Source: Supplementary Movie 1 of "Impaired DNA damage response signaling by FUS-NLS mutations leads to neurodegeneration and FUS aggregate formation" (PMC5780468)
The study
The authors derive spinal motor neurons from human induced pluripotent stem cells, with normal FUS or with ALS mutations in its nuclear localization sequence, and study how the neurons and their axons change as they mature in culture.

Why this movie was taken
It is part of the live imaging of organelles in axons at two ages. Neurons sit on one side of a microfluidic chamber and their axons grow through narrow channels (short, 150 µm version) to the other side. Mitochondria are stained with Mitotracker Deep Red FM, shown in yellow. Rows, top to bottom: control (WT Ctrl) at 9 days in vitro (DIV9), FUS mutant at DIV9, control at DIV21, FUS mutant at DIV21. The matching analysis uses FUS-GFP WT as control and FUS-GFP P525L as mutant; the movie itself does not name the lines. Left column: distal exit of the channel; right: proximal entry, on the cell body side; the middle column has no position label. Clock 0 to 119.4 s, about 0.6 s per frame. Scale bar 10 µm.

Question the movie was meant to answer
How do mitochondria move in these axons, and does it differ with genotype, age in culture or position along the axon?

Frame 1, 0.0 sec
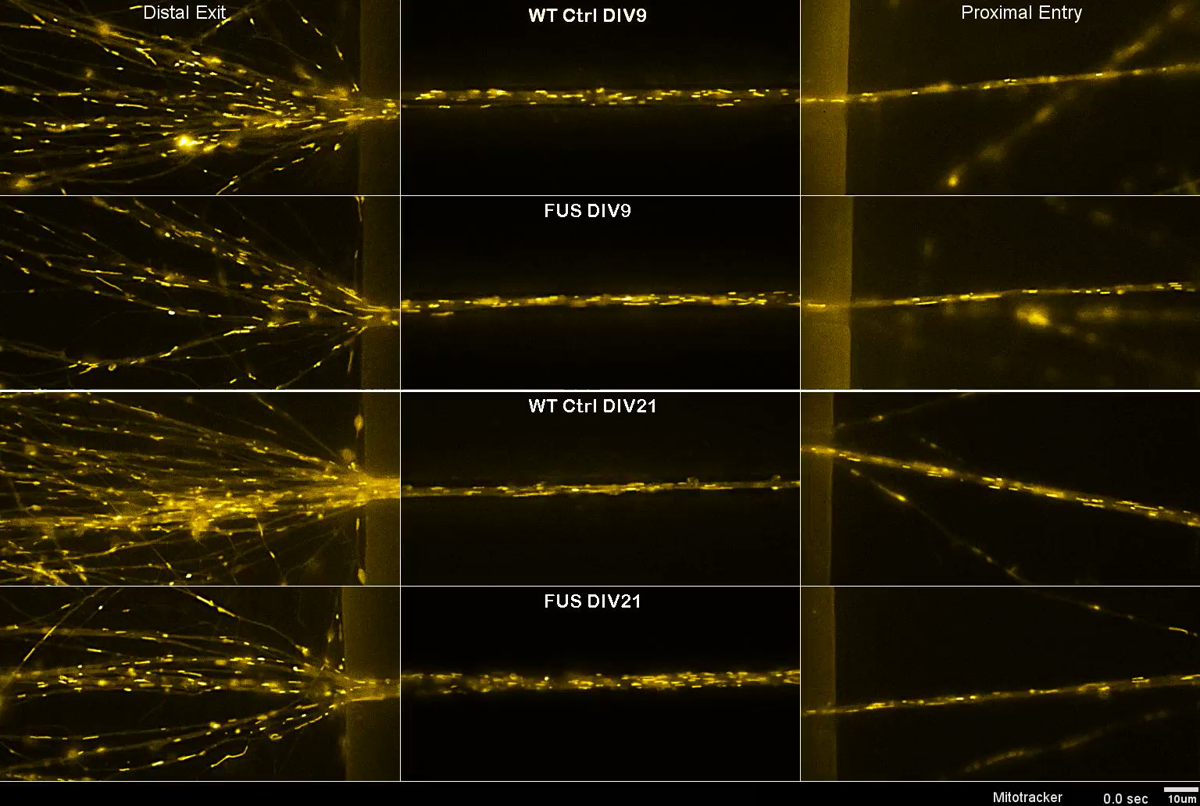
Human motor neurons have sent axons from the cell-body side through narrow channels, where they run as tight bundles before fanning out as separate fibres at the distal exit. Each axon depends on mitochondria for local ATP and calcium buffering far from the soma. In axons generally, microtubules point plus-end outward, so kinesin-1, coupled through Miro and TRAK, carries mitochondria distally and dynein brings them back, while many others stay docked. FUS is a mainly nuclear RNA-binding protein, and mutations in its nuclear localization sequence let it build up in the cytoplasm. The movie asks whether this changes mitochondrial transport, and whether any change depends on age or appears first far from the soma.

At time zero, all four cultures have mitochondria along their axons at the proximal entry, mid-channel and distal exit, mostly as short, separate rods aligned with the axon. The DIV21 mutant axons are not emptied distally, so mitochondria must have reached there earlier. MitoTracker loading is partly potential-dependent, so the labelling suggests the organelles were polarized when stained. The DIV21 control has a denser distal fan than the mutant, but axon number could explain that. A still cannot separate moving from docked mitochondria; any defect must show in the coming two minutes.

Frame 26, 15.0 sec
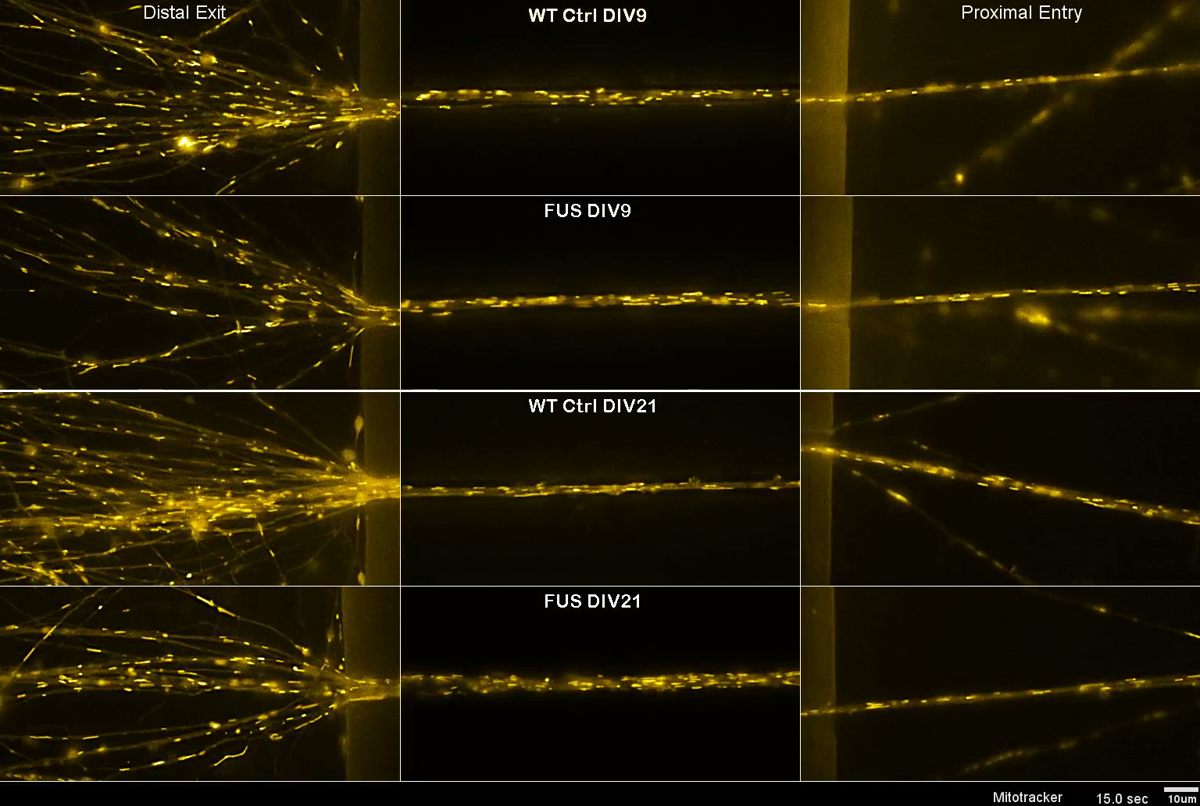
Most mitochondria stay docked over these 15 seconds in all four cultures, while a minority run along their axons. In the distal fans many rods and spots keep their places, including the long curved mitochondrion in the DIV21 mutant and the brightest body in the DIV9 control, and the mutant fan is already the least changed of the four.

Transport runs in both directions. In the DIV9 control's mid-channel bundle, two mitochondria part from nearly the same spot: one runs toward the soma side at about 3.5 µm/s, the other toward the distal side at about 1.7 µm/s, if this view is oriented like its neighbours. In the mature mutant's channel one moves distally at about 1 µm/s. Its proximal bundle is rearranged at least as much as that of the young mutant, so the mature mutant axons have not lost transport as a whole.

Steady mitochondrial runs near 1 µm/s are reported in other neurons [PMC5084152], so the fastest cargo here is unusually quick. The stationary ones are probably anchored to microtubules or actin, for example through syntaphilin, or pausing between runs.

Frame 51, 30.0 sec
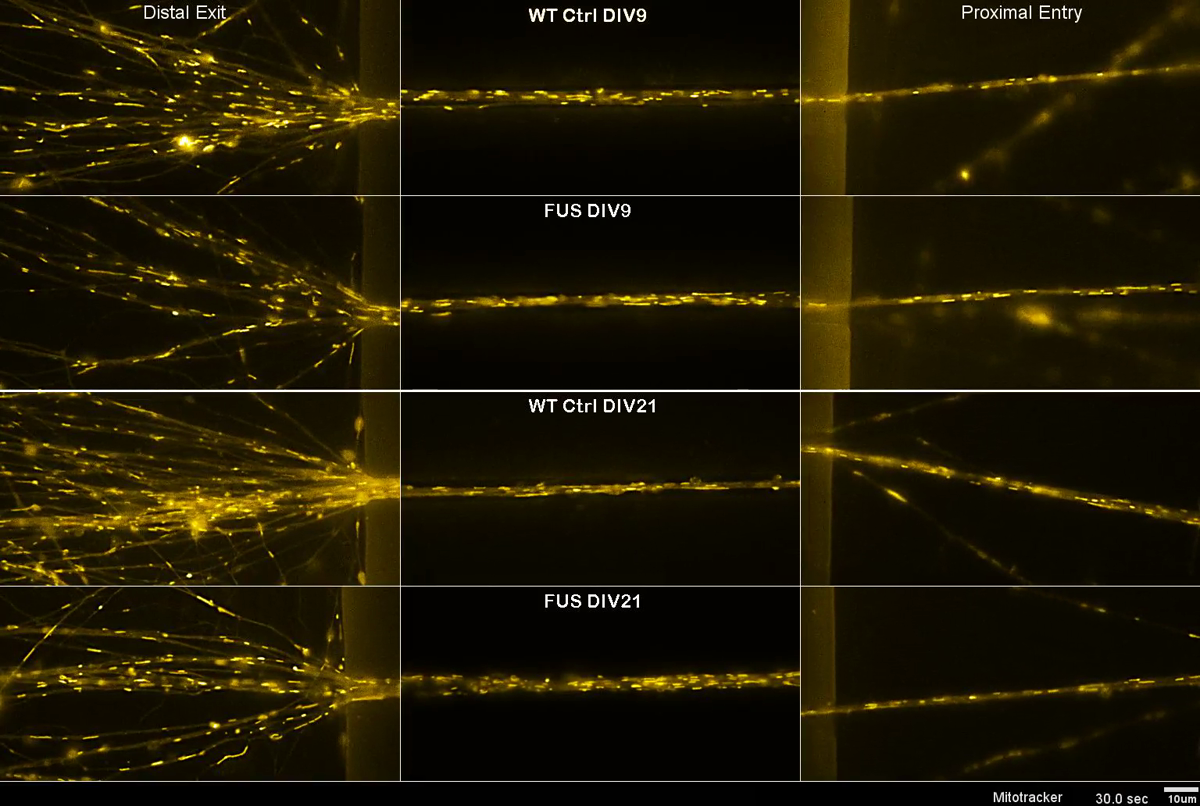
The axons keep a docked majority and a moving minority, but the moving minority is missing from one place, the DIV21 mutant's distal fan. About 96% of its mitochondria keep their places over these 15 seconds, against roughly 87% in the DIV21 control fan and 73 to 80% in the DIV9 fans. In the mature control fan a rod near the channel exit runs back toward the channel at about 2 µm/s, so distal transport is active in control axons of the same age.

In the DIV9 mutant fan, a rod that lay across a bundle travels on along its own thin crossing neurite, about 9 µm at 0.6 µm/s, while the rods it crossed stay docked. Another mitochondrion there runs outward at more than 2 µm/s. Young mutant axons therefore still move mitochondria far from the soma, probably by kinesin and dynein.

The mature mutant also keeps transport proximally: a small cargo on a thin neurite runs toward the channel side at about 3.6 µm/s. The loss is thus local to its distal axons. In the DIV9 control, a bright body on a proximal side neurite creeps about 2 µm, far slower than a motor run, so it may pause often or ride on a shifting neurite.

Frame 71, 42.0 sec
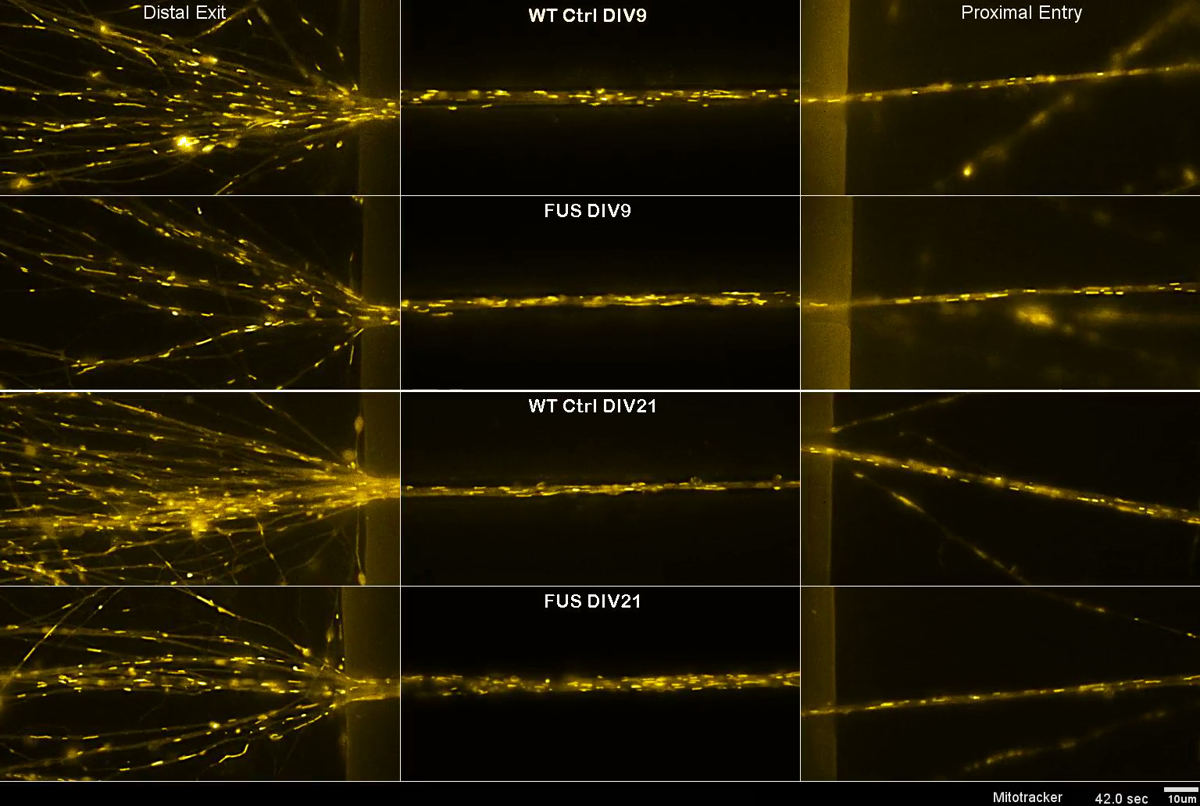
Mitochondria travel along axons in all parts of these cultures except the DIV21 mutant's distal fan. At the same age the control's fan does transport: on a well-separated lower axon a mitochondrion sets out away from the channel at about 1.3 µm/s, outward and so probably by kinesin. In the mutant fan about 94% of mitochondria keep their places, and the long curved one only draws in its trailing end slightly. That is matched distal evidence for a mature-stage arrest.

The DIV9 mutant shows no such loss. A distal rod moves about 1 µm/s back toward the channel, and a mitochondrion roughly 11 µm long slides several µm toward the soma side along the edge of the mid-channel bundle.

The mature mutant still moves mitochondria nearer the soma. One proximal rod separates from a stack and creeps away from the channel at about 0.5 µm/s, and another runs distally in the channel at about 1.3 µm/s.

In the DIV21 control, a small cargo on a proximal neurite reaches the channel mouth at about 5 µm/s. The rod on the neighbouring side neurite advances about 3 µm away from the channel between 32 and 36 seconds, stretching as it goes, then stops; its earlier stillness was a long pause.

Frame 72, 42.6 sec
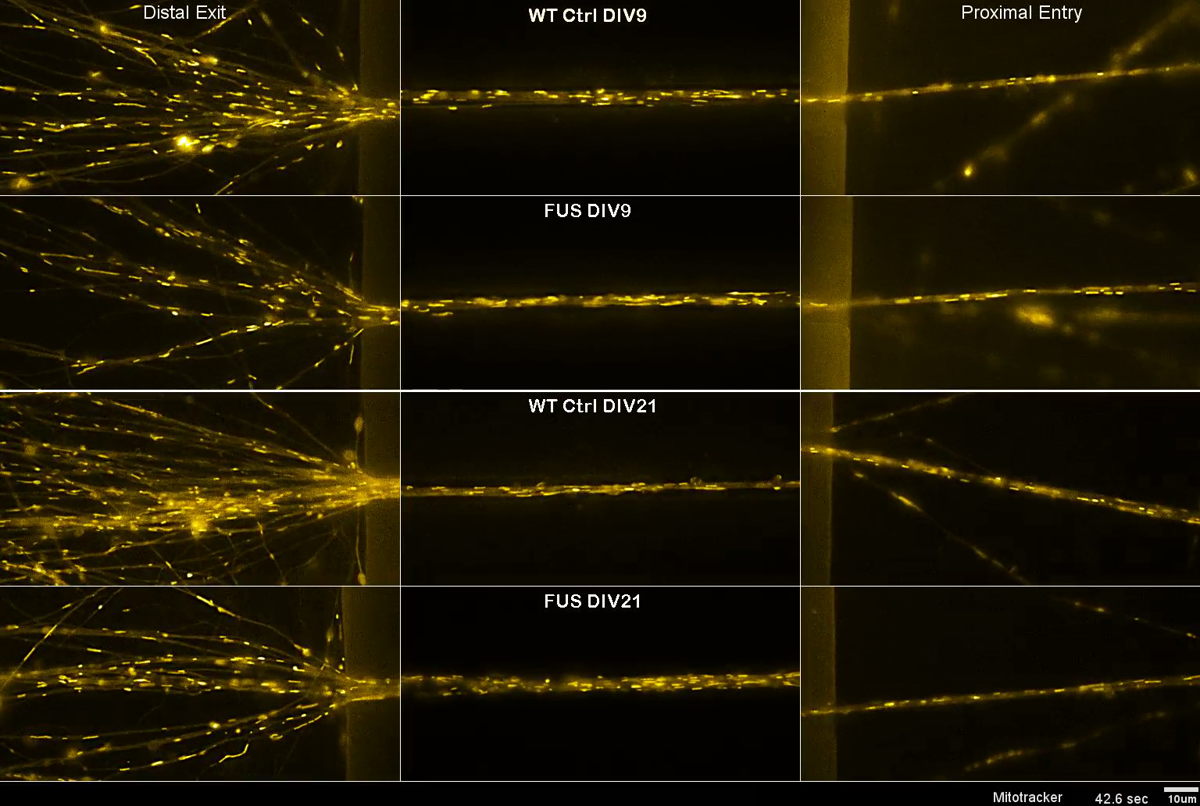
Most mitochondria keep their places over this 0.6-second step, but the fastest carried ones visibly advance. In the DIV9 mutant's mid-channel bundle, the long mitochondrion at the edge slides about 3 µm farther toward the soma side, nearly 5 µm/s at that moment. A cargo that fast is being pulled by engaged motors, since neither diffusion nor drift could carry it that far while its neighbours stay put. The young mutant's distal rod, which was running earlier, is pausing, so cargo in the same culture can be in different transport states at once.

The DIV21 distal fans show almost no change. For a mitochondrion at 1 µm/s the step would be only about 0.6 µm, so this short interval cannot separate docking from slow carriage there. The rod on the DIV21 control's proximal side neurite makes no clear further step.

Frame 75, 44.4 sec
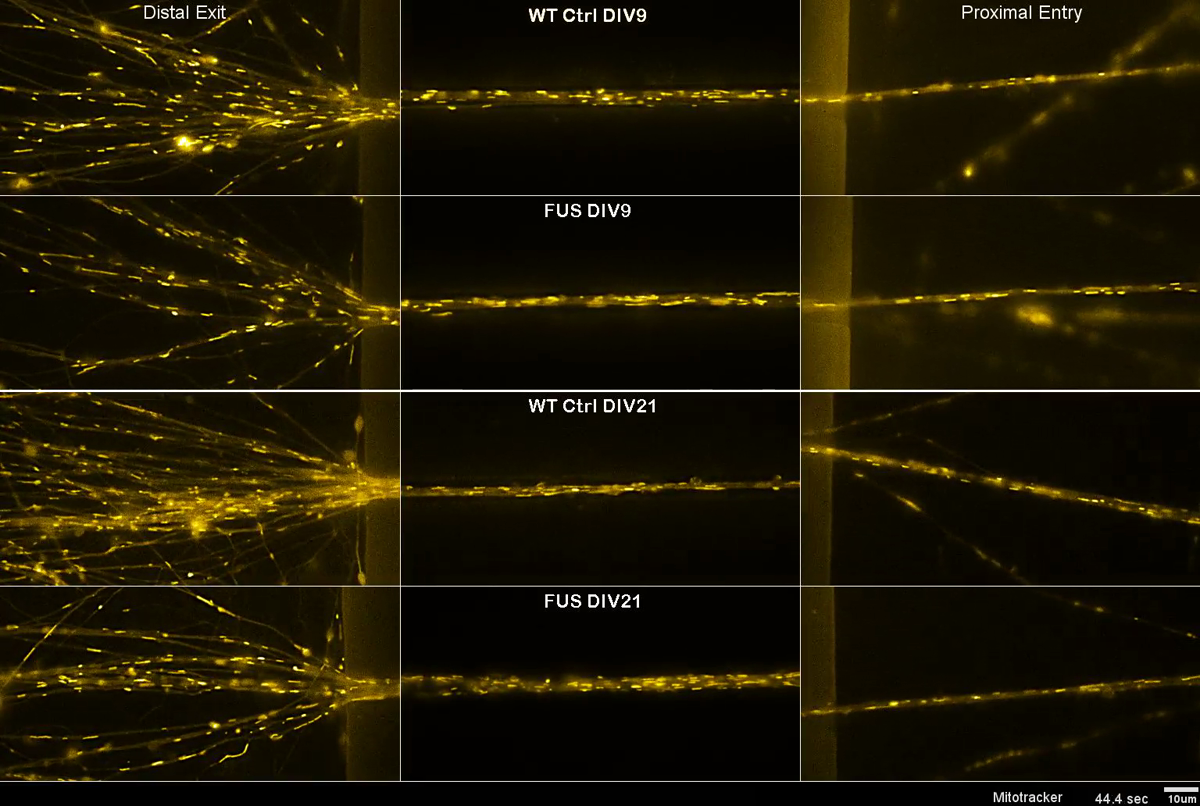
Transport stops and restarts in the young mutant within these 1.8 seconds. The rod on the lower axon of its distal fan, paused a moment ago, sets off again toward the channel and covers about 4 µm, roughly 2 µm/s. In the same culture's mid-channel bundle, the long edge mitochondrion keeps sliding toward the soma side. Both moves are retrograde if the views share one orientation, and probably driven by dynein. Run, pause and run again is how mitochondria are carried in other neurons too.

In the DIV21 control fan, the mitochondrion on the lower axon moves on another 2 µm or so away from the channel. No mitochondrion in the DIV21 mutant fan makes a comparable step; its rods keep their spacing along individual axons.

The rod on the DIV21 control's proximal side neurite shifts about 1 µm outward, a distance that could equally be neurite movement or focus.

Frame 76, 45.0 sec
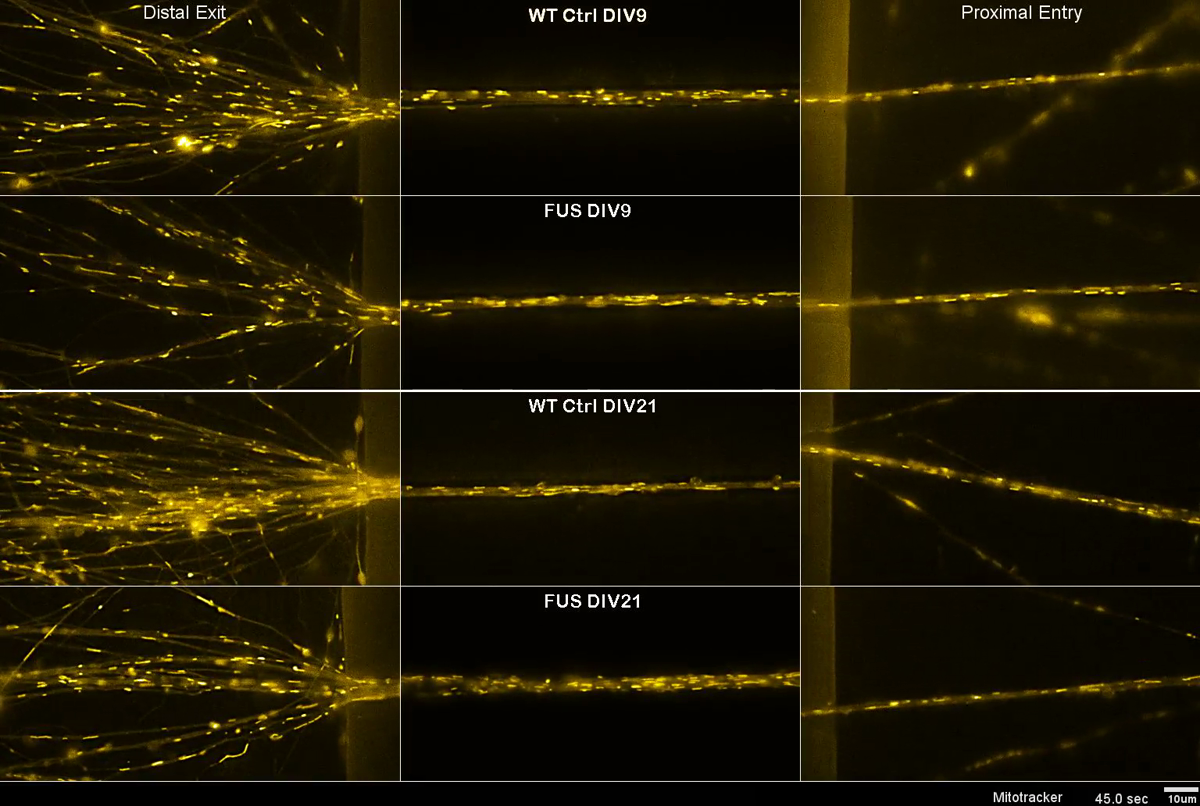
One mitochondrion is clearly under way in this 0.6-second step: the rod on the lower axon of the DIV9 mutant's fan advances about 2 µm farther toward the channel, between 3 and 4 µm/s, the same direction as its last step. Its motors are therefore still engaged, probably dynein on an axon whose microtubules point outward. Rods along the same axon stay where they are, so the axon itself is not moving.

Nearly all the others hold their positions, including those in both DIV21 fans, where a step this short would hide a cargo moving at 1 µm/s or less. The curved mitochondrion of the DIV21 mutant keeps its bend. The rod on the DIV21 control's proximal side neurite does not move measurably.

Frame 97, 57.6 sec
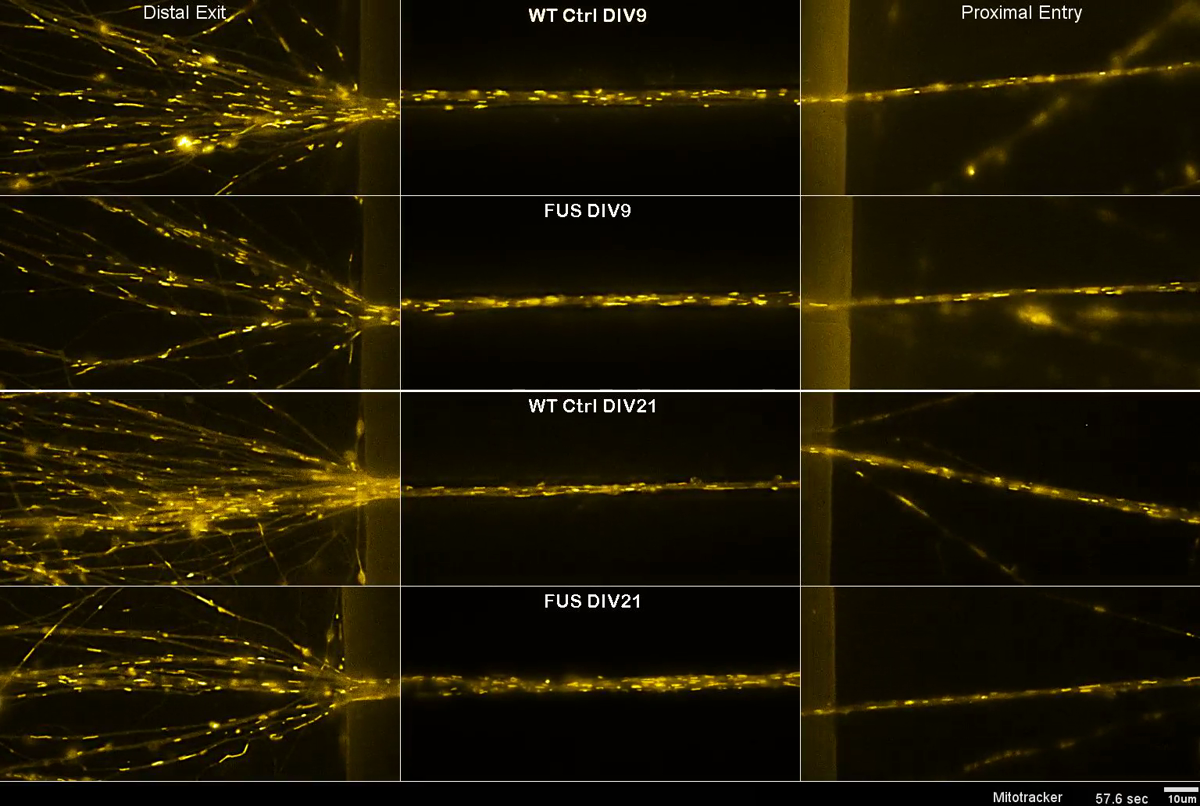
Over 12.6 seconds the DIV21 mutant's distal mitochondria behave almost entirely as docked cargo, while the other three fans keep some in motion. About 96% of them hold their places, against 87% in the DIV21 control and about 80% in the young cultures. The curved mitochondrion stays put. In the mature control, the mitochondrion on the lower fan axon completes a run of roughly 21 µm away from the channel; no distal mutant mitochondrion does anything like it.

Young axons carry cargo both ways. In the DIV9 control's fan a small cargo runs outward along a central axon, and near the proximal entry a mitochondrion sets out toward the soma at about 2 µm/s. In the DIV9 mutant's channel one runs distally at more than 5 µm/s.

The mature mutant is still able to transport near the soma: a spot on its thin proximal neurite moves about 6 µm away from the channel at 0.6 µm/s, and the rod in its proximal bundle keeps creeping the same way. The rod on the DIV21 control's side neurite only wobbles by about 1 µm and dims, which fits a focus change. The DIV9 control's bright body has nearly stopped creeping.

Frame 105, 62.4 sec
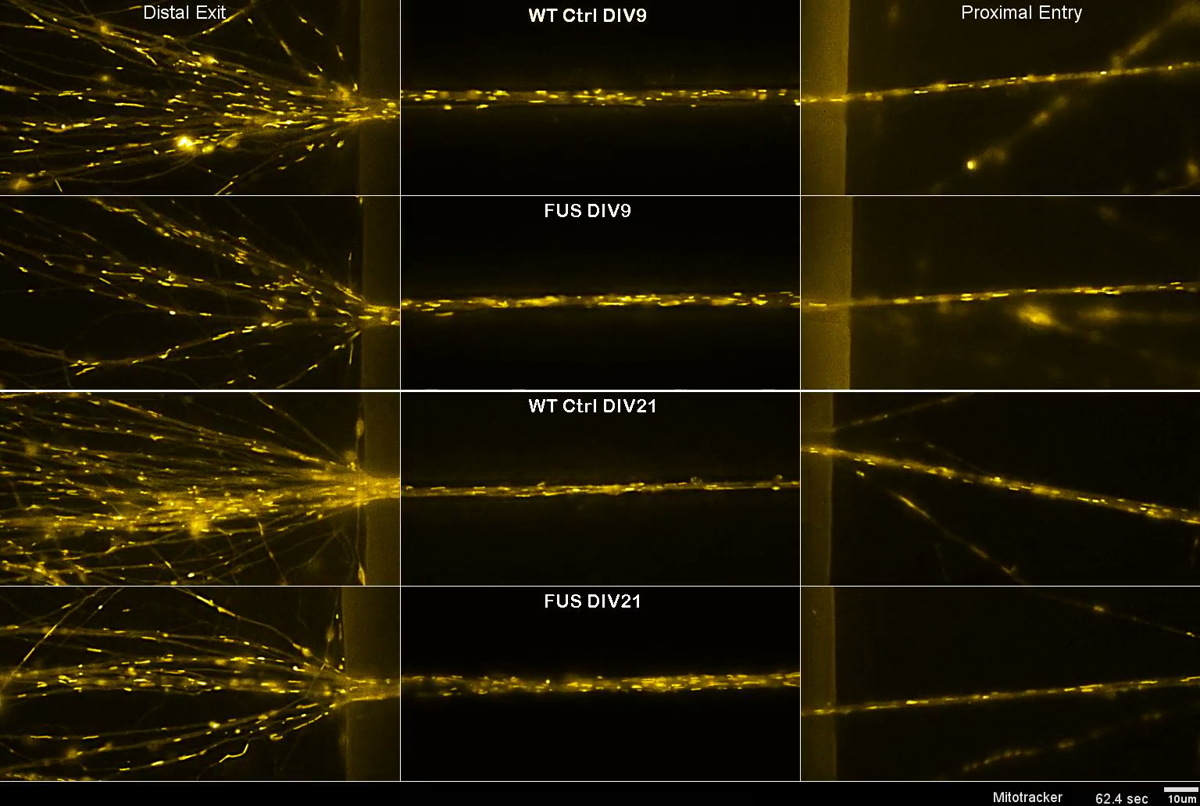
Retrograde transport is in full swing in the young control over these 4.8 seconds. Along the edge of its mid-channel bundle a mitochondrion runs toward the soma side at about 3 µm/s, passing docked ones without disturbing them, and a second moves the same way through the proximal entry at about 2 µm/s. Such one-way runs are probably dynein carrying mitochondria back from the axon.

In the distal fans some mitochondria shift in both DIV9 cultures and a few in the DIV21 control, whereas about 98% hold their places in the DIV21 mutant, including its curved mitochondrion. The mature mutant's proximal rod continues its slow creep, so the stillness is confined to the distal end.

The bright body on the DIV9 control's proximal side neurite shifts again by roughly 2 µm, mostly in the second half. Its jump is oblique to the neurite, which fits movement of the neurite as well as carriage inside it. The rod on the DIV21 control's side neurite regains signal at nearly the same place, so its dimming was probably focus.

